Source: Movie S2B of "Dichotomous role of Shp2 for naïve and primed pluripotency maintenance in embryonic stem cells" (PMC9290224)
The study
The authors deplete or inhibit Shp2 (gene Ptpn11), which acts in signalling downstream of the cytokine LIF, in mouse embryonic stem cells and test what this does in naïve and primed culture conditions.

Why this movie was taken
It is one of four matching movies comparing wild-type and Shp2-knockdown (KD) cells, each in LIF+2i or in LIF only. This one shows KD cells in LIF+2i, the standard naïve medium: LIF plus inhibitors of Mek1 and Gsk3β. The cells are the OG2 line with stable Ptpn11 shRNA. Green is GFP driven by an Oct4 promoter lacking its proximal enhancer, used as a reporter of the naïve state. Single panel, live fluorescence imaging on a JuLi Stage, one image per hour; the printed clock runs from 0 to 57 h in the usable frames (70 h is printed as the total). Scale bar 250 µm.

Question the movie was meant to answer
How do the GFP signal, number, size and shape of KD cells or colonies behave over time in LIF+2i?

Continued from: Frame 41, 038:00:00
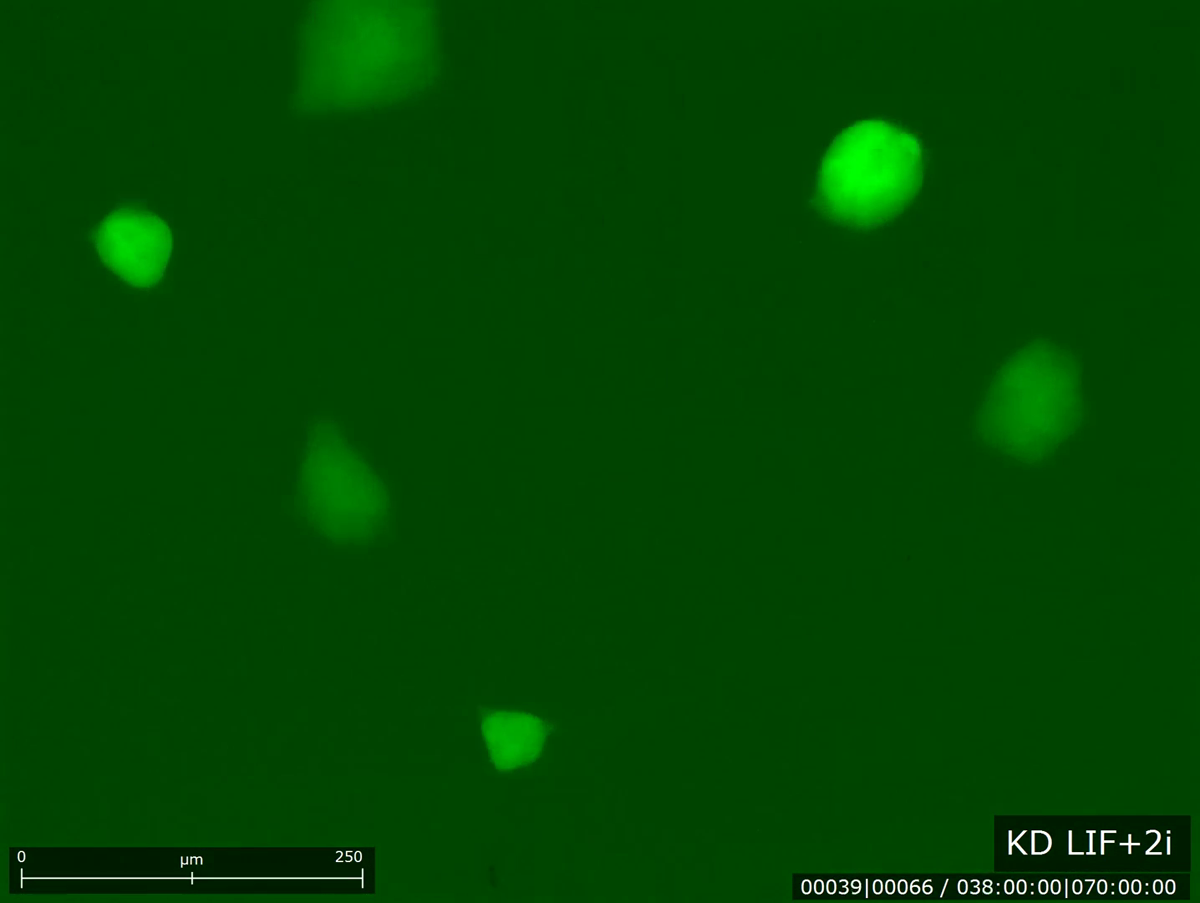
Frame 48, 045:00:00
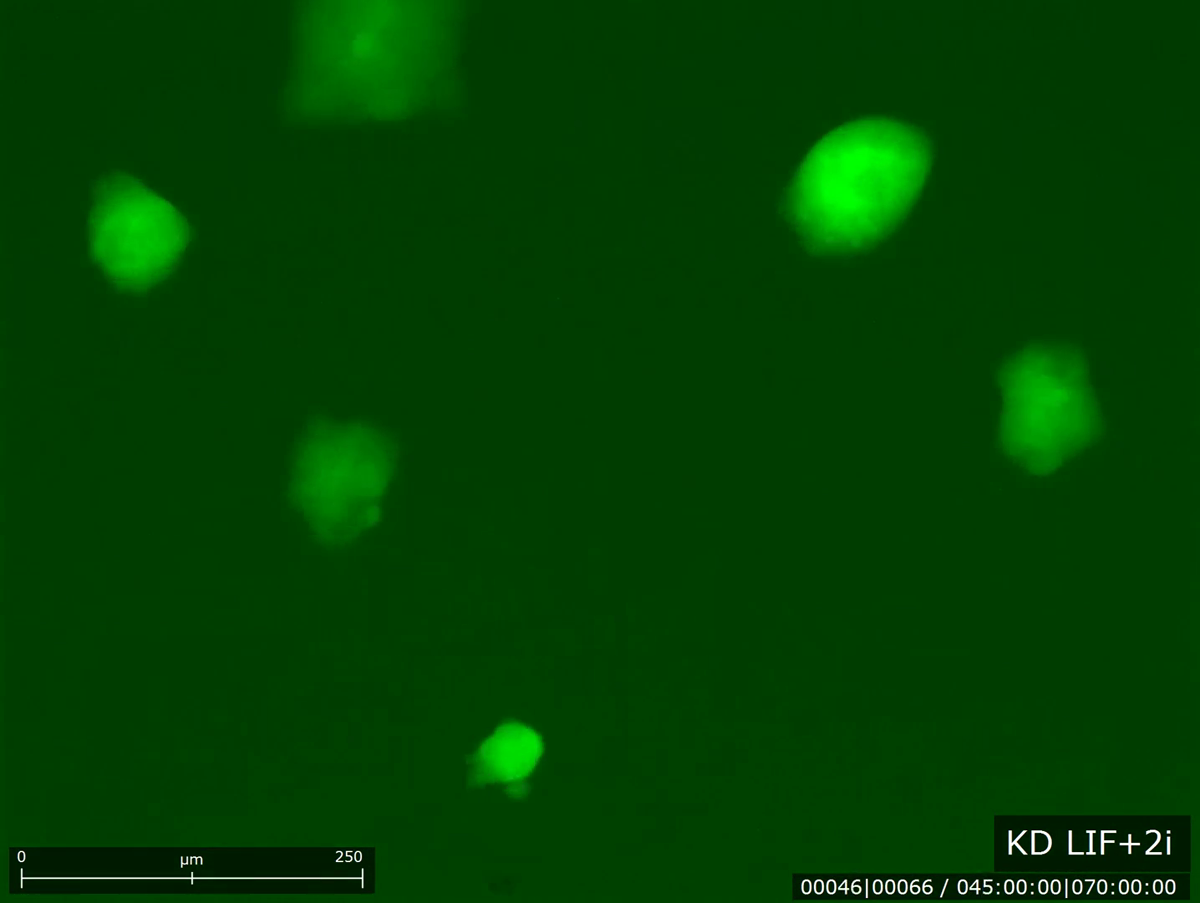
The knockdown colonies are now expanding as cohesive, GFP-positive bodies, so Shp2 depletion is not stopping growth in this medium. The upper-right colony, about 80 µm wide at 38 h, becomes a smooth oval roughly 110 µm long while staying bright. Flattening should have dimmed it, so proliferation probably adds cells while E-cadherin adhesion and cortical tension keep the edge smooth. The left-hand colony grows from about 60 to 75–90 µm across.

Mitosis probably contributes: the left-hand colony shows bright lumps at 39 h, and the right-hand one two adjacent bodies, each about 12 µm, at 44 h. Both sets fade soon afterwards, as re-spreading daughters would, although blebs or dying cells remain possible. Small rounded bodies at the top colony's edge at 44 h have the same possible explanations.

The central colony fills out from a teardrop, then puts out short processes and knobs. The lowest colony remains the most compact, yet its area rises by about a quarter and its total GFP about 1.6-fold, the same pace as the others. By 45 h it is rounder and brighter, with dim fragments at its base, so blebbing, retraction or early damage are all possible. All six units keep reporter signal.

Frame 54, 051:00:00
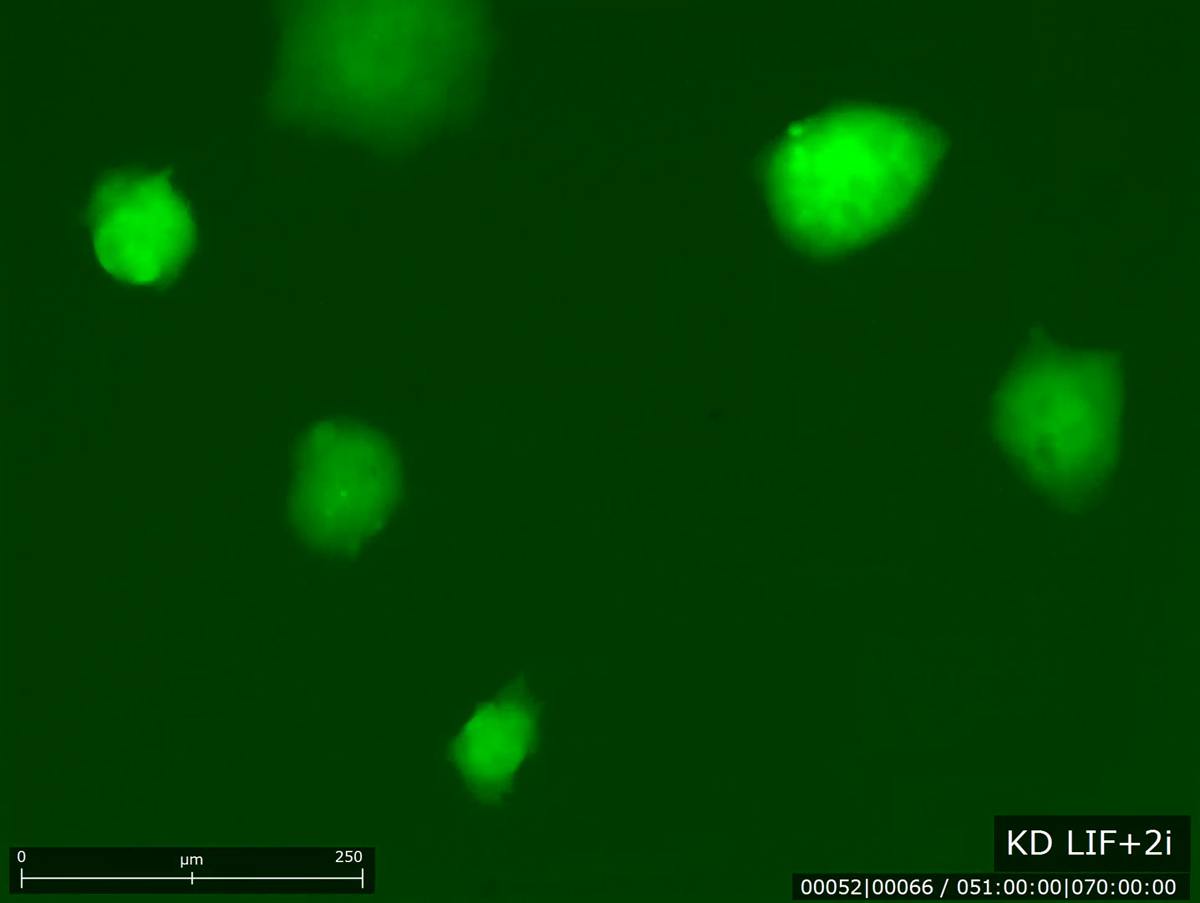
The knockdown colonies keep enlarging, but they now divide between compacting and spreading. The upper-right colony sends out short processes at opposite ends at 49–50 h and stretches along a new axis to about 135 µm without losing brightness, so proliferation probably accompanies protrusion. The speck beside it at 46–48 h and the bright spot on its rim at 51 h could be blebs, shed fragments or a rounded cell.

The right-hand colony repeatedly extends and withdraws thin tips while widening from about 75 to 95 µm and dimming slightly, as expected if integrin-based adhesion is flattening it. Its dark pits may be gaps between cells. By contrast, the left-hand colony barely widens but brightens and rounds up, which suggests doming, and the central one resorbs its knobs by 46 h.

The lowest unit sends out new processes and its body enlarges, so early damage now looks unlikely. All six remain GFP-positive, with no clear reporter loss.

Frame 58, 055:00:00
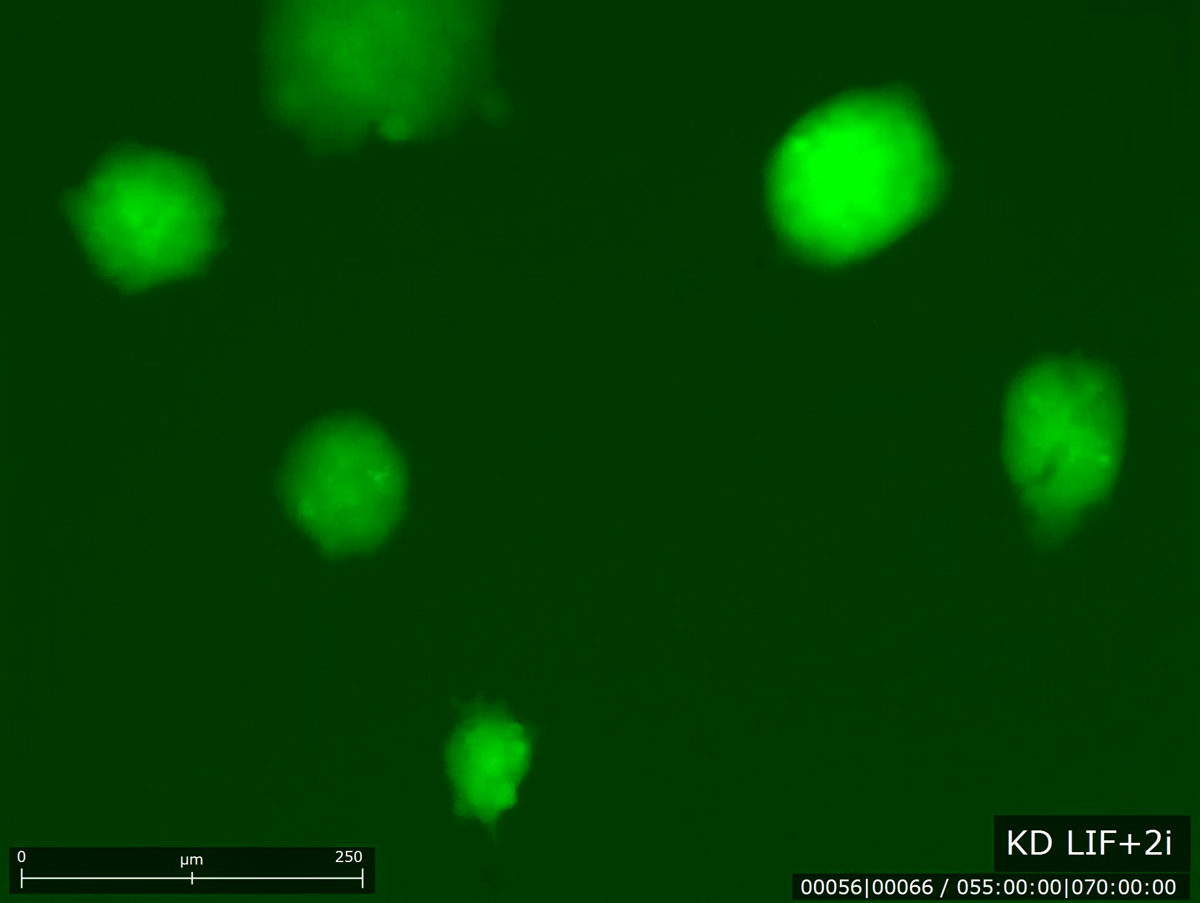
The knockdown colonies keep enlarging while switching between rounded and spread shapes. The left-hand colony reverses the doming I suggested: from 52 h it widens to about 110 µm, sends out short edge processes and dims slightly. Its area grows about 1.6-fold while its total GFP rises only about 1.3-fold, so stacked cells are probably spreading over the substrate, which thins the GFP path, rather than simply dividing.

The upper-right colony instead broadens across its short axis to about 120 µm, becomes rounder and brightens steadily, until its centre saturates. Cells are probably being added and stacked under cortical tension, though more GFP per cell is possible. The right-hand colony withdraws its two tips and rounds off, leaving one tail, while its pit becomes a slit, perhaps a gap between contracting cells.

At the top colony's rim, cell-sized round bodies recur, at 52–53 h and 55 h, as they did at 44 and 46 h. They could be mitotic cells, shed cells or large blebs. The lowest unit becomes lumpy and spiky while its area rises by about a sixth and its total GFP by about a quarter, much as elsewhere. Naïve reporter signal persists in all six.

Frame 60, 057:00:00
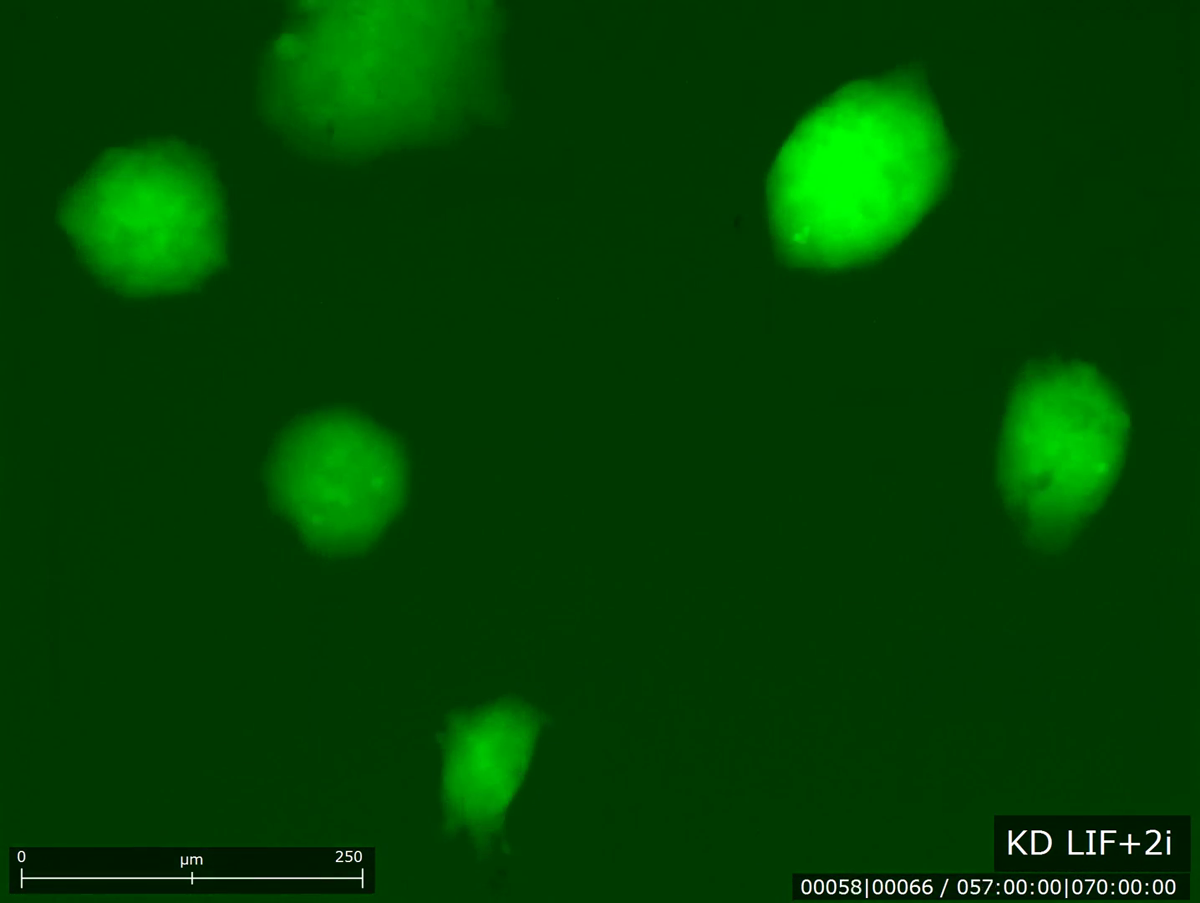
The knockdown colonies end the usable sequence still growing and still remodelling. Over two hours the left-hand and central colonies widen modestly, the central one from about 95 to 105 µm, probably through cell addition plus slight spreading. The upper-right colony draws out a pointed tip yet stays the brightest, which suggests local adhesion and pulling at one edge of a thick dome. Tiny bright grains near its opposite end at 57 h may be fragments of a dying cell, or small blebs.

The lowest unit changes fastest: it is lumpy at 55 h, smooth at 56 h, then stretched and angular with several processes by 57 h. Its lumps were therefore probably reversible contraction or blebbing. The right-hand colony's pit persists, favouring a stable gap or a non-fluorescent cell over a passing cleft.

All six sites retain reporter signal and remain separate. In the five sites not cut by the field edge, total GFP is now about 22–44 times its starting value, so leftover protein from 0 h cannot explain the signal and reporter is still being made. Even the lowest site lags the fastest by only about one doubling. Knockdown is thus compatible with growth and sustained naïve reporter here, though this movie alone cannot separate protection by 2i from the effect of Shp2 loss.

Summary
In LIF+2i, LIF–Stat3 signalling, Mek1 inhibition and Gsk3β inhibition together protect the naïve state, while Shp2 normally promotes Ras–Erk signalling and restrains Stat3 (PMC3924847). This movie follows Shp2-knockdown cells in that medium. At 0 h, six GFP-positive single cells or small groups, about 25–40 µm across, are attaching. The top one rounds up, becomes a pair and re-spreads within 3 h, as in mitosis; paired bodies there at 12 h and at the lowest site at 21 h suggest further divisions but do not prove them. At 24 h, when the background jumps as after a medium change, a fragmented cluster appears beside the upper-right colony, which absorbs it by 31 h and smooths into a mass about 80 µm wide. From 31 to 57 h the colonies enlarge, probably by proliferation, cohesion and stacking, while edges still extend and withdraw. By 57 h five are roughly 95–180 µm across, the top one being cut by the field edge, and the compact lowest one is about 65 × 100 µm. All six retain reporter signal.

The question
GFP persists and accumulates at all six sites. Total GFP above background rises about 22–44-fold at the five uncut sites, so stable protein inherited from 0 h cannot explain it and the reporter is still being made. That equals a doubling about every 10–13 h, if the display scale is linear and constant; promoter strength per cell cannot be read, because cells cannot be counted. The number of sites stays at six, and GFP-negative cells would be missed. Colony width grows roughly three- to fivefold at most sites. Small angular or rounded units become mostly smooth, compact colonies, some with pointed edges.

The wild-type movie in LIF+2i looks different. Those colonies become ragged, with separate rounded cells around them; total GFP rises about 14-fold over a roughly 20-fold larger area, so mean brightness falls by about a third. Here it rises about 34-fold over a 14-fold larger area, so mean brightness rises about 2.5-fold. Knockdown therefore goes with tighter, brighter colonies even when Mek is inhibited, but this compares one field with one field.

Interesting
Knockdown colonies stay smoother and brighter than wild-type ones in the same medium. With Mek already blocked, stronger Stat3 activity could raise the reporter. Weaker focal-adhesion maturation, seen when Shp2–ROCK2 signalling fails in podocytes (PMC9468603), could favour rounding over spreading, and a thicker colony would also look brighter. The contrast is clear in these fields; its cause is a guess. Use confocal stacks to measure GFP per nucleus, phospho-Stat3 and paxillin in knockdown, wild-type and Shp2-rescued cells.

The upper-right colony absorbs a fragmented neighbour (24–31 h) that it probably did not shed, because its own GFP did not fall. Colonies may therefore not be clonal, and fragmentation may be reversible blebbing. I am fairly confident of the merger, less so of the neighbour's viability. Mix two nuclear colours, add a caspase reporter and block E-cadherin.

Size and growth come apart. The lowest colony is only about 55 µm across at 45 h, when the upper-right is about 110 µm, yet from 24 h its total GFP multiplies at about the same pace. Colonies also switch between compact and spread shapes, as the left-hand one does when widening from 52 h and the lowest at 55–57 h. Founder number, an early lag and the balance of cortical tension and integrin adhesion could set the footprint. The shape changes are clear; the mechanism is a guess. Count nuclei, and test myosin or FAK inhibition.

